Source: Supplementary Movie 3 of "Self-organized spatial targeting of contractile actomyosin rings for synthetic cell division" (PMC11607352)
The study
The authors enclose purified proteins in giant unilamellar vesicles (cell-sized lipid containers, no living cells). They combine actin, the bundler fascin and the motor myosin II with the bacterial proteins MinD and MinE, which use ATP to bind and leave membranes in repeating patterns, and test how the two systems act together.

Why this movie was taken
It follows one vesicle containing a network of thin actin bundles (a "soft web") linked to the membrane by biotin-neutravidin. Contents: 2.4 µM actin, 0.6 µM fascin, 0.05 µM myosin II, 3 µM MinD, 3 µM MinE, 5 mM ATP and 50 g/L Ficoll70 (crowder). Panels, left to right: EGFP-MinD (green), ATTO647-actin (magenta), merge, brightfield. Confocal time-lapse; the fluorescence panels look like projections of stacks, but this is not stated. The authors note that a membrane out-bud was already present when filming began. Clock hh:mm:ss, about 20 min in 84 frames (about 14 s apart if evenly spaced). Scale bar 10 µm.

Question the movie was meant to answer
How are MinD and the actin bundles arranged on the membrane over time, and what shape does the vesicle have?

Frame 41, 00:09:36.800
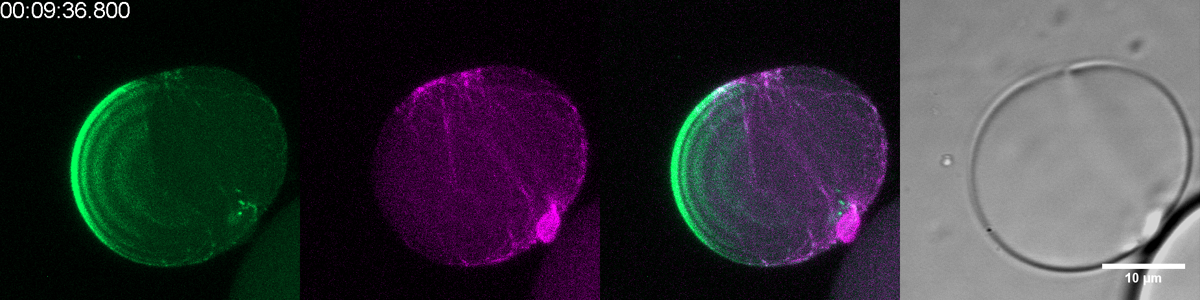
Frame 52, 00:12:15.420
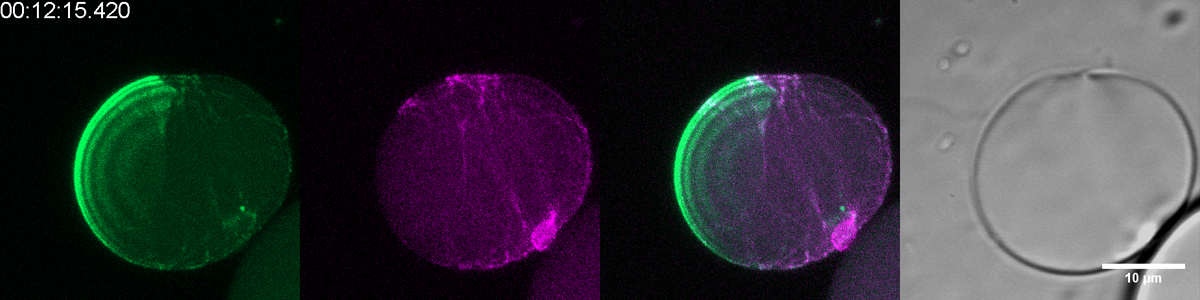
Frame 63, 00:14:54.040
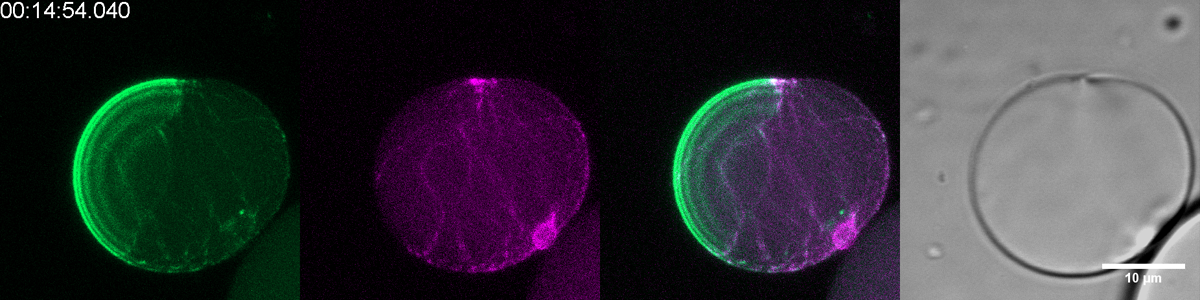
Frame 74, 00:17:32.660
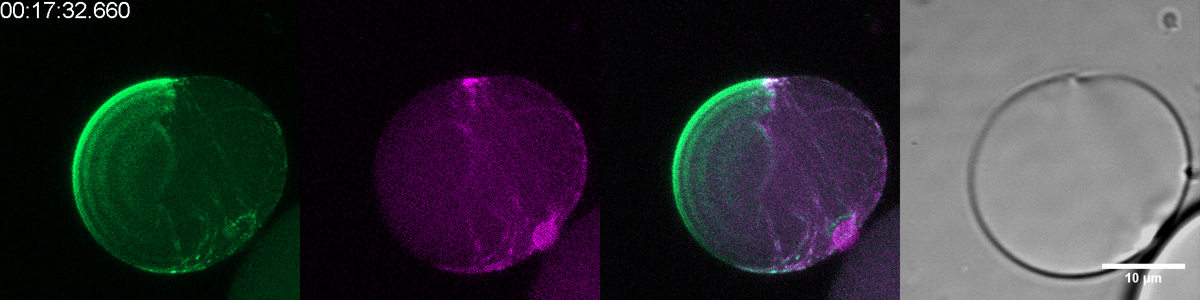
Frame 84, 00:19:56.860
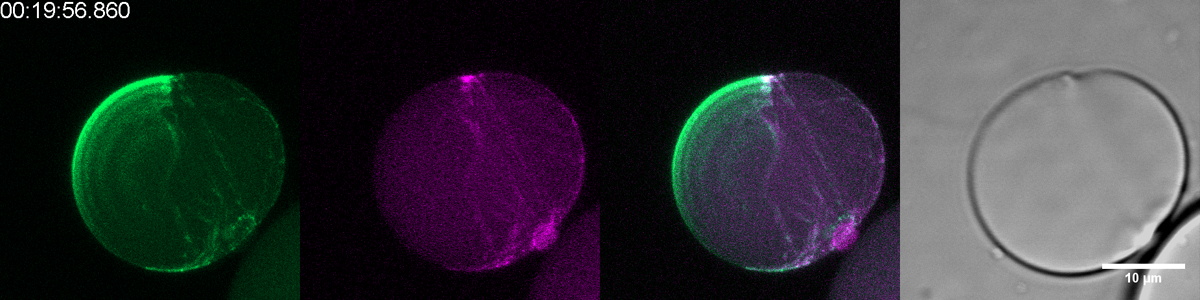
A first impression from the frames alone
A membrane-bound actin bundle creeps, then slips and is swept away with MinD's dense edge right behind it. Seen: at 13:28-14:11 dense MinD ends abruptly at an actin cluster that creeps down the rim. By 14:40 the cluster is low on the rim with the dense edge still adjoining it, by 14:54 the bundle curves across the face, and by 15:23 it is among the lower bundles. The bud and top focus barely move. The fast phase was estimated at 0.3-0.4 um/s. Established: Min waves can transport lipid-anchored streptavidin. Inference: MinD load may build behind a tethered bundle until tethers yield, a stick-slip form of Min-driven cargo transport. Myosin pulling, with MinD only filling freed membrane, predicts a similar sequence at 14 s sampling.

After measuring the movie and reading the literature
An actin bundle creeps, then slips along membrane
Once, in one artificial cell, an actin bundle crept along the membrane for minutes while a step in MinD density grew across it and the membrane flattened there; it then raced to the other bundles in about a minute with dense MinD close behind, and the membrane rounded up again.

What cannot be tested comes first. No myosin-free, Min-free or faster movie is available, so the cause of this event is open. It is one event in one vesicle; the full sequence was found in 0 of 5 other movies, in which curvature was not measured.

The event itself is real. An actin bundle on the left rim crept at 0.025 µm/s or less to frame 56 and about 0.05 µm/s to frame 59, then moved at 0.15 to 0.55 µm/s over the left cap and reached the lower bundles by frame 64. The bud stayed put, but the top focus shifted about 2 µm and returned, and the vesicle centre also moved a little, so 'barely move' is too strong.

The first reader's dense edge was not there from the start. At frames 50-52 MinD was bright on both sides although creep had begun. MinD ahead then fell from 236 to 140 over frames 54-60 while MinD behind stayed at the display ceiling. The step was therefore large before the fast phase. The steepest MinD fall lay 0.4-2 µm on the leading side of the actin peak through frame 62, with no growing gap. Meanwhile curvature at the bundle fell from 0.063 to 0.033 per µm, the flat patch moved with it, and was gone at frame 62; brightfield agrees but is noisier.

I infer that MinD on one side and tension in the bundle both contribute. Against a MinD push alone, creep preceded the step and a second strand slid through bright MinD without one. Against tension alone, the step came before the fast phase. The flattening does not decide it: the paper shows MinD bulging the membrane outward between bundles, and the rim behind this bundle bulged too. Support from Movie 1 is mixed: its node moved clearly away from MinD in 2 of 4 right-side waves and back in 2 of 4 left-side waves, and barely in the rest. Movies 2 and 7 show displacements of the same sense by eye only.

The source paper already reports Min-driven displacement, bending and collapse of bundles, including rings without myosin, and plots Movie 1's shifts in Fig. 1d. Rings also slip in Min-free vesicles (PMC8050101). What remains new is one resolved time course of creep, growing MinD step, fast slip and membrane release. Calling it stick-slip, or claiming that tethers yielded, goes beyond what was seen.

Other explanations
1. Contraction or elastic snap alone, MinD filling freed membrane: about 27%. For: actomyosin rings slide and collapse without Min (PMC8050101); trailing strand inside bright MinD; creep before the step. Against: the step grows before the fast phase; no gap at 14 s. Not excluded.
2. MinD push alone, no stored tension: about 10%. For: no-myosin transport. The flattening does not exclude it: the paper's own Fig. 3b,c shows MinD bulging membrane outward between bundles, and here the rim behind the bundle does bulge at f59-60 (deviation -0.1 to +0.2 µm). Against: creep with balanced MinD.
3. A whole-vesicle shift or disturbance at f57-61 triggers the slip or contributes to the shape change: about 2%. For: centre and top focus move then. Against: the flat patch is local and follows the bundle.
4. Rotation, drift or display artefact: about 1%. Bud and lower bundles hold while the bundle moves 23 µm; the ahead-side MinD fall from f54 is below the clip level.

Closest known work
PMC11607352 (source, opened): nearest. Same system, same push, bundle displacement, no-myosin ring folding, MinD bulging between bundles. Left as new: one time course of creep then fast slip, its speed, and the travelling flattening that vanishes.
PMC8050101 (opened, passages): actomyosin rings slide and collapse in vesicles without Min; same slippage, no MinD.
PMC6158289 (opened, passages): MinDE waves transport lipid-anchored streptavidin as a travelling diffusion barrier; static FtsZ networks were not transported. Flat membrane, no actin.
PMC7986748 (abstract in search only): MinDE deforms flat vesicles.

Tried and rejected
First outline fit printed nothing, replaced. Automatic actin peak jumped strands at f59 and f65-67; the bundle was re-tracked in hand-set windows, so tracking is not blind. Circle deviation was ambiguous; local curvature used. Total green is flat through the slip (25.8 to 26.1, then about 25), saturation-limited. Movie 1 test over all frames weakened the earlier 'node reverses with MinD side' claim: 4 of 8 scored waves gave small steps, and the right-side signal at f2-8 appears contaminated by a neighbouring vesicle (this is inference from the frames). Movie 5 and 6 rim kymographs were distorted by neighbours or shape changes and not scored. The stick-slip keyword search found no match; limited search.

